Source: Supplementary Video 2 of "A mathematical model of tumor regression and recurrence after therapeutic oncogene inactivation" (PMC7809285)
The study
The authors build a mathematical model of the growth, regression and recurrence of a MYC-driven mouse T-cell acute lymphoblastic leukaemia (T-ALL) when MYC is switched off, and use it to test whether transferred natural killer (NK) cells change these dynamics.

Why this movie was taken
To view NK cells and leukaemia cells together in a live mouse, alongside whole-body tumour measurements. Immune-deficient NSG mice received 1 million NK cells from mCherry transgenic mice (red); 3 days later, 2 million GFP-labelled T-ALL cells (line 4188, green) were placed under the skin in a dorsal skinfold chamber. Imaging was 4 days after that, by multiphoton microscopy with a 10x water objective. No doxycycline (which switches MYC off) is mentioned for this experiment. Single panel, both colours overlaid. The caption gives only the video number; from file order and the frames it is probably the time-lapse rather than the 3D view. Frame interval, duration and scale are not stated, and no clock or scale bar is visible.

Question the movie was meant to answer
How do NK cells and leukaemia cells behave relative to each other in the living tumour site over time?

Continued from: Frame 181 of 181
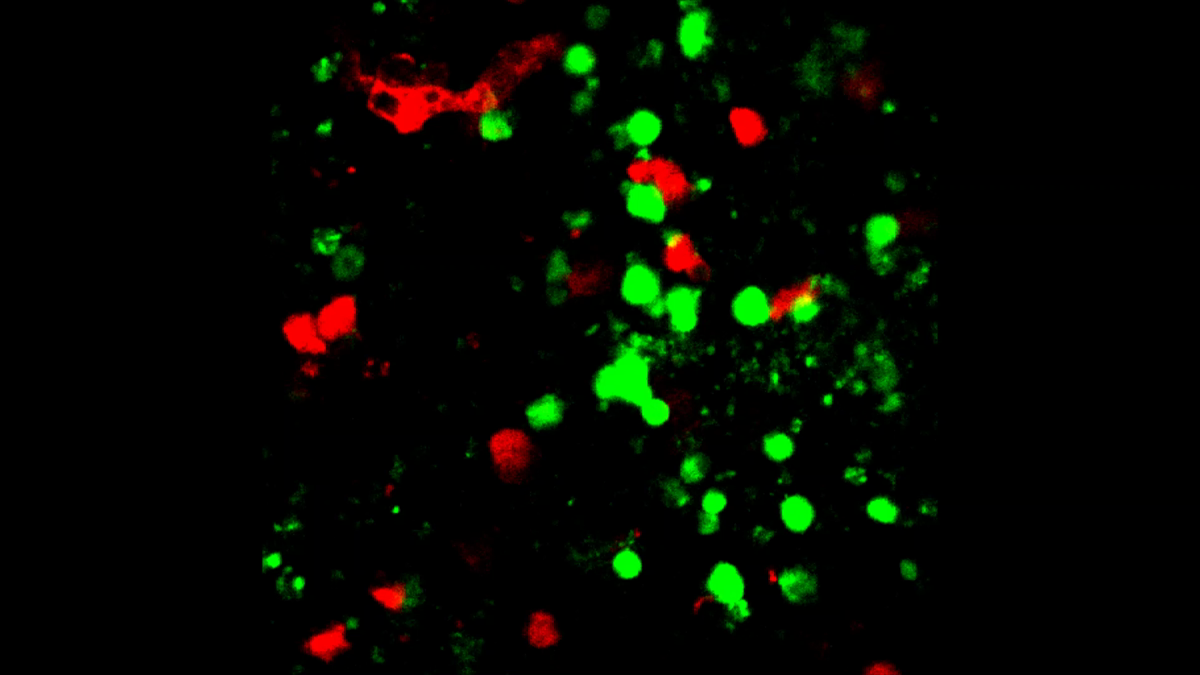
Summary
This graft pairs MYC-driven T-ALL cells (GFP) with transferred mCherry cells in a mouse lacking its own functional NK cells. NK killing elsewhere depends on contact, synapse formation and perforin/granzyme release; here only contact and shape are visible. No frame interval is given, so times are frame numbers; the file holds 31 distinct images, each shown for about six frames. The paper's Video 1 shows the same field, apparently earlier.

At frame 1, round leukaemia cells lie among GFP debris, several already touched by mCherry cells. By frame 26 the GFP-carrying mCherry cell withdraws a tip from a leukaemia cell, which survives; in Video 1 it had squeezed out between two leukaemia cells, so this is probably its rear. The wedged cell instead spreads over one neighbour: their overlap, present at frame 1, grows almost fourfold by 181. The mCherry body on a leukaemia doublet also keeps contact, and another mCherry cell bunches up against a dim GFP-positive body. Away from the clusters, one mCherry cell crawls about four-fifths of its length, then stops beside a small GFP-positive body by frame 146. A macrophage-like cell forms a ring by frame 98 that is incomplete by 146. No contacted leukaemia cell visibly dies.

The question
The movie answers it partly. mCherry cells and leukaemia cells share the site and their contacts are mostly persistent: the wedged cell and the doublet-associated cells remain engaged from frame 1 to 181, while one contact breaks by frame 26. Contacted cells stay bright and whole. The wedged cell's neighbour loses about 14% of its bright area, but an untouched leukaemia cell loses about 22%, so this is not a sign of killing. GFP is saturated in most leukaemia cells, so partial leakage would be hidden. Cluster mCherry cells mostly reshape, whereas a distant one crawls, which could mean contact arrests motility, but this is too few cells to establish.

Survival after contact is not unusual: for melanoma cells in mouse lung, about half of NK encounters killed in the first 4 hours after arrival, but almost none after 24 hours (PMC8849286). In a related MYC-driven T-lymphoma model, transferred NK cells delayed growth in NSG mice, yet lymphoma MYC also impaired NK maturation (PMC7275060). Without timing, depth or death reporters, the movie cannot separate surveillance, failed synapses and slow killing, show what produced the debris, or show whether NK cells alter tumour growth.

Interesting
First, the GFP-carrying cell may not carry its GFP. Its patch slides steadily across the cell from frame 1 to 121, then projects beyond the cell edge by 133. In Video 1 a different GFP body overlaps the same cell's other end. The cell is probably climbing over remnants or small leukaemia cells; release of swallowed material is possible. Confidence is moderate; z-stacks with a pH-sensitive tumour label would test this.

Second, the macrophage-like cell makes a ring around a space with no GFP but faint mCherry, which opens again beside a GFP-positive particle, and GFP overlap grows on its process beside a leukaemia cell from frame 146 to 181. This could be cup-like ruffling, macropinocytosis or nibbling of tumour material, or depth overlap. Confidence is low to moderate; z-stacks, fluid dextran and F4/80 with NK1.1 staining would test this, and a host-versus-donor marker would show where the cell's mCherry comes from.

Third, a dim leukaemia cell moves almost one cell diameter toward a granular GFP body between frames 1 and 181, far more than the field drifts, without visible mCherry contact. In Video 1 it starts against this body and parts from it, so it may be wandering locally rather than being carried. Early in Video 1 an mCherry-positive body also overlaps the granular one and then fades from view, so this remnant may have had an mCherry partner. Confidence is moderate for the movement, low for its cause; 3D tracking against collagen signal, with an actomyosin inhibitor, would test this.

Fourth, GFP overlap widens on the wedged cell while its neighbour stays bright. This could be synapse spreading, membrane transfer (trogocytosis) or sliding in depth. Confidence is low; 3D imaging with a membrane dye, a calcium reporter and a caspase reporter in the leukaemia cells could distinguish them.

